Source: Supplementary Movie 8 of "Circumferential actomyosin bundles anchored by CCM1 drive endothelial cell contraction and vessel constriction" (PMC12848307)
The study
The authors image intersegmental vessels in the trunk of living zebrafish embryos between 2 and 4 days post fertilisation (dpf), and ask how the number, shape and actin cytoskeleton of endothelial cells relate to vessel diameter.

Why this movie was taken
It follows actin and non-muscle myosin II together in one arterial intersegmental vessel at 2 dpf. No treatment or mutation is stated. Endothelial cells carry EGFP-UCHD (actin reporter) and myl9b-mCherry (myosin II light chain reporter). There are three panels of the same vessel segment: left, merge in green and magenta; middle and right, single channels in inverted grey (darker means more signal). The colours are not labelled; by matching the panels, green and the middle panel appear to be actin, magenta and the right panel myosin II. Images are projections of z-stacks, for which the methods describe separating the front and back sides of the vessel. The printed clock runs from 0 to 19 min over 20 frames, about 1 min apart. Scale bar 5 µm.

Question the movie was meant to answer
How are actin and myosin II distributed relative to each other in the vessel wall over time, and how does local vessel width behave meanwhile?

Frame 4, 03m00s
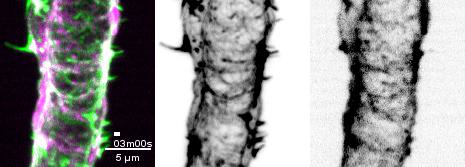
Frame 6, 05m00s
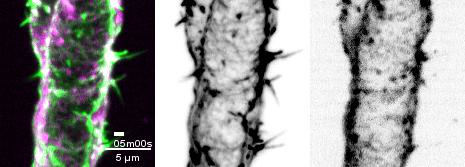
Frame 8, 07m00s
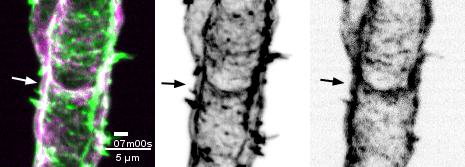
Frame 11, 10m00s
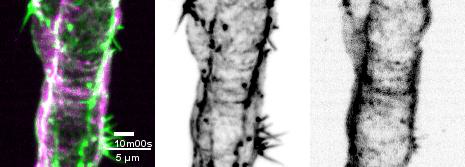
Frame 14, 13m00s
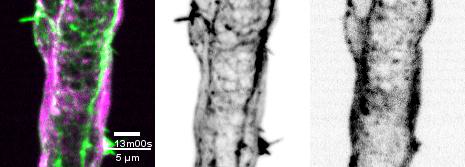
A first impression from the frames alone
The band clears cortex on one side only, then vanishes within about a minute of its tightest state. Seen: from 6 to 8 min the band sharpens at its upper edge. Cortex above it is depleted of both reporters, while a diffuse myosin skirt remains below. At 9 min the sharp arc is gone but a smaller cleared patch persists. The authors' arrows mark the band, but the background does not explain the one-sidedness or abrupt loss. Inference: cortex may flow in mainly from above, the upper edge may be a border, or myosin may be locally removed there. Loss at peak compaction would fit tension-triggered disassembly or detachment.

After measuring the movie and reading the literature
Contractile band keeps one sharp, fixed edge
In one zebrafish vessel, a contractile band in the wall keeps its upper edge at nearly the same place for about 12 minutes, and after its tightest moment the band spreads and re-forms instead of vanishing; why the edge stays put is untested.

What could not be tested comes first. This is one band in one vessel, at one frame a minute, in display-scaled projections. No other opened movie can repeat the myosin test, and nothing marks nuclei or junctions. No cause is shown.

In the wall of this artery, actin and myosin II gather into a circumferential band, sharpest at 8 min. The first reader said it is sharper above than below, clears cortex above, and vanishes within a minute.

The sharpness is real in myosin. At 8 min the upper edge is 2.2 times steeper than the lower, matched by 3% of 31 other myosin peaks. Over 5-17 min, 7 of 12 myosin peaks are strongly one-sided that way and two lean the other way. Actin does not share it: 1 of 8. The authors' 3D view of the same stack shows the skirt and the hole.

The clearing is weak. Myosin above the band rises at 6 min and returns to its earlier level, no darker than cortex further down. Another band lies about 3 µm above, so the patch is partly a gap between bands. The zone above could supply at most about 41% of the gain from 6 to 7 min.

The vanishing is mostly wrong. The peak does drop fast, to 51% in myosin and 37% in actin, and the authors' curve shows the same drop. But summed myosin dips only 23%, then exceeds its earlier value by 12 min, and a peak is back at the same row at 10 min. The vessel keeps narrowing until about 10-11 min on the clock. Release at peak tension is not supported.

The addition is a nearly fixed edge. From 5 to 17 min the steepest upper edge lies within 5 rows in 13 of 13 myosin and 10 of 13 actin frames, against 1 of 5 and 0 of 5 earlier. It holds in myosin without straightening in three of three strips, and in actin in two of three. The p values are too small because the null ignores persistence, and a looser criterion finds a slope there earlier too. It may therefore be a lasting feature of vessel shape.

I read this as condensation against a nearly stationary line, then spreading and re-forming (about 55%). The line may be a shoulder seen in projection, a cell border or the rim of a nuclear region.

The paper plots the rise and fall; I found no mention of the edge. Bundle formation by myosin pulses and sparse actin around bundles are known. A modest finding.

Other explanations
1. Projection geometry or fixed vessel shape (a shoulder or waist in a tilted half-tube) makes the edge look sharp and fixed: about 40%, compatible with the main description. For: wider above; fixed in both channels; weak signs of the edge before 5 min. Against: the 3D view shows the skirt and hole; sharpness changes several-fold while the waist width changes little.

2. Cell border or rim of a nuclear region: about 20% (inference). For: stationary; bulge above. Against a border: junctions are thick continuous lines (Movie 6) and none follows the arc for long. No markers.

3. Tension-triggered disassembly or detachment at peak compaction (first reader): about 12%. For: actin falls to 37% and myosin to 51% in one step; the authors' myosin curve also drops from about 0.98 to 0.67 between points 9 and 10. Against: summed myosin dips 23% then exceeds its earlier value; the band is back at the same row a minute later; narrowing continues. Width at 8-10 min is 68, 70, 68 px, no clear recoil.

4. Cortex drawn mainly from above: about 10%. For: rows 76-88 lose 343 from 6 to 7 min. Against: they had gained 308 the minute before, rows 60-76 gain 501 in the same step, and the budget does not balance.

5. Focus change or bleaching: under 5% (the band returns).

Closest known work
Nearest, opened: PMC7603353 (Marcksl1). Same vessel type; dynamic Myl9b intensity in trunk vessels; lower actin density around bundles in Marcksl1-overexpressing cultured cells. Left as new: a persistent sharp edge on one side of a band, in one vessel.

PMC12848307 (source, opened): the same band, its rise and fall, and diameter; not the edge.

PMC7877910 (opened): myosin pulses turn cortical mesh into bundles, mainly under the nucleus, in cultured cells. No fixed edge in the passages read.

PMC4714978 (opened): arcs fuse into bundles while moving; contractile fibres are protected from disassembly, contrary to the first reader's idea.

PMC11564304 (opened): oscillating junctional constrictions with myosin enrichment in zebrafish endothelium; junctional, not cortical.

PMC6105311 (opened): aorta, oscillating circumferential actomyosin in emerging blood stem cells.

PMC10808230 (listing only): Drosophila trachea, circumferential cables from fusing actin clusters.

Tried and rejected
Focus jump and drift (not supported). Straightening artefact (the myosin edge persists without it). Saturation: 12.7% of band pixels at 8 min, 15% in the merge, so not correctable. Flow from above: budget does not balance. Cross-correlation above the band: erratic, no flow claim. General one-sidedness in actin movies: none. One-sidedness of actin in this band: 1 of 8, rejected. Downward-only spread from 8 to 9 min: rejected, rows 60-76 gained more.

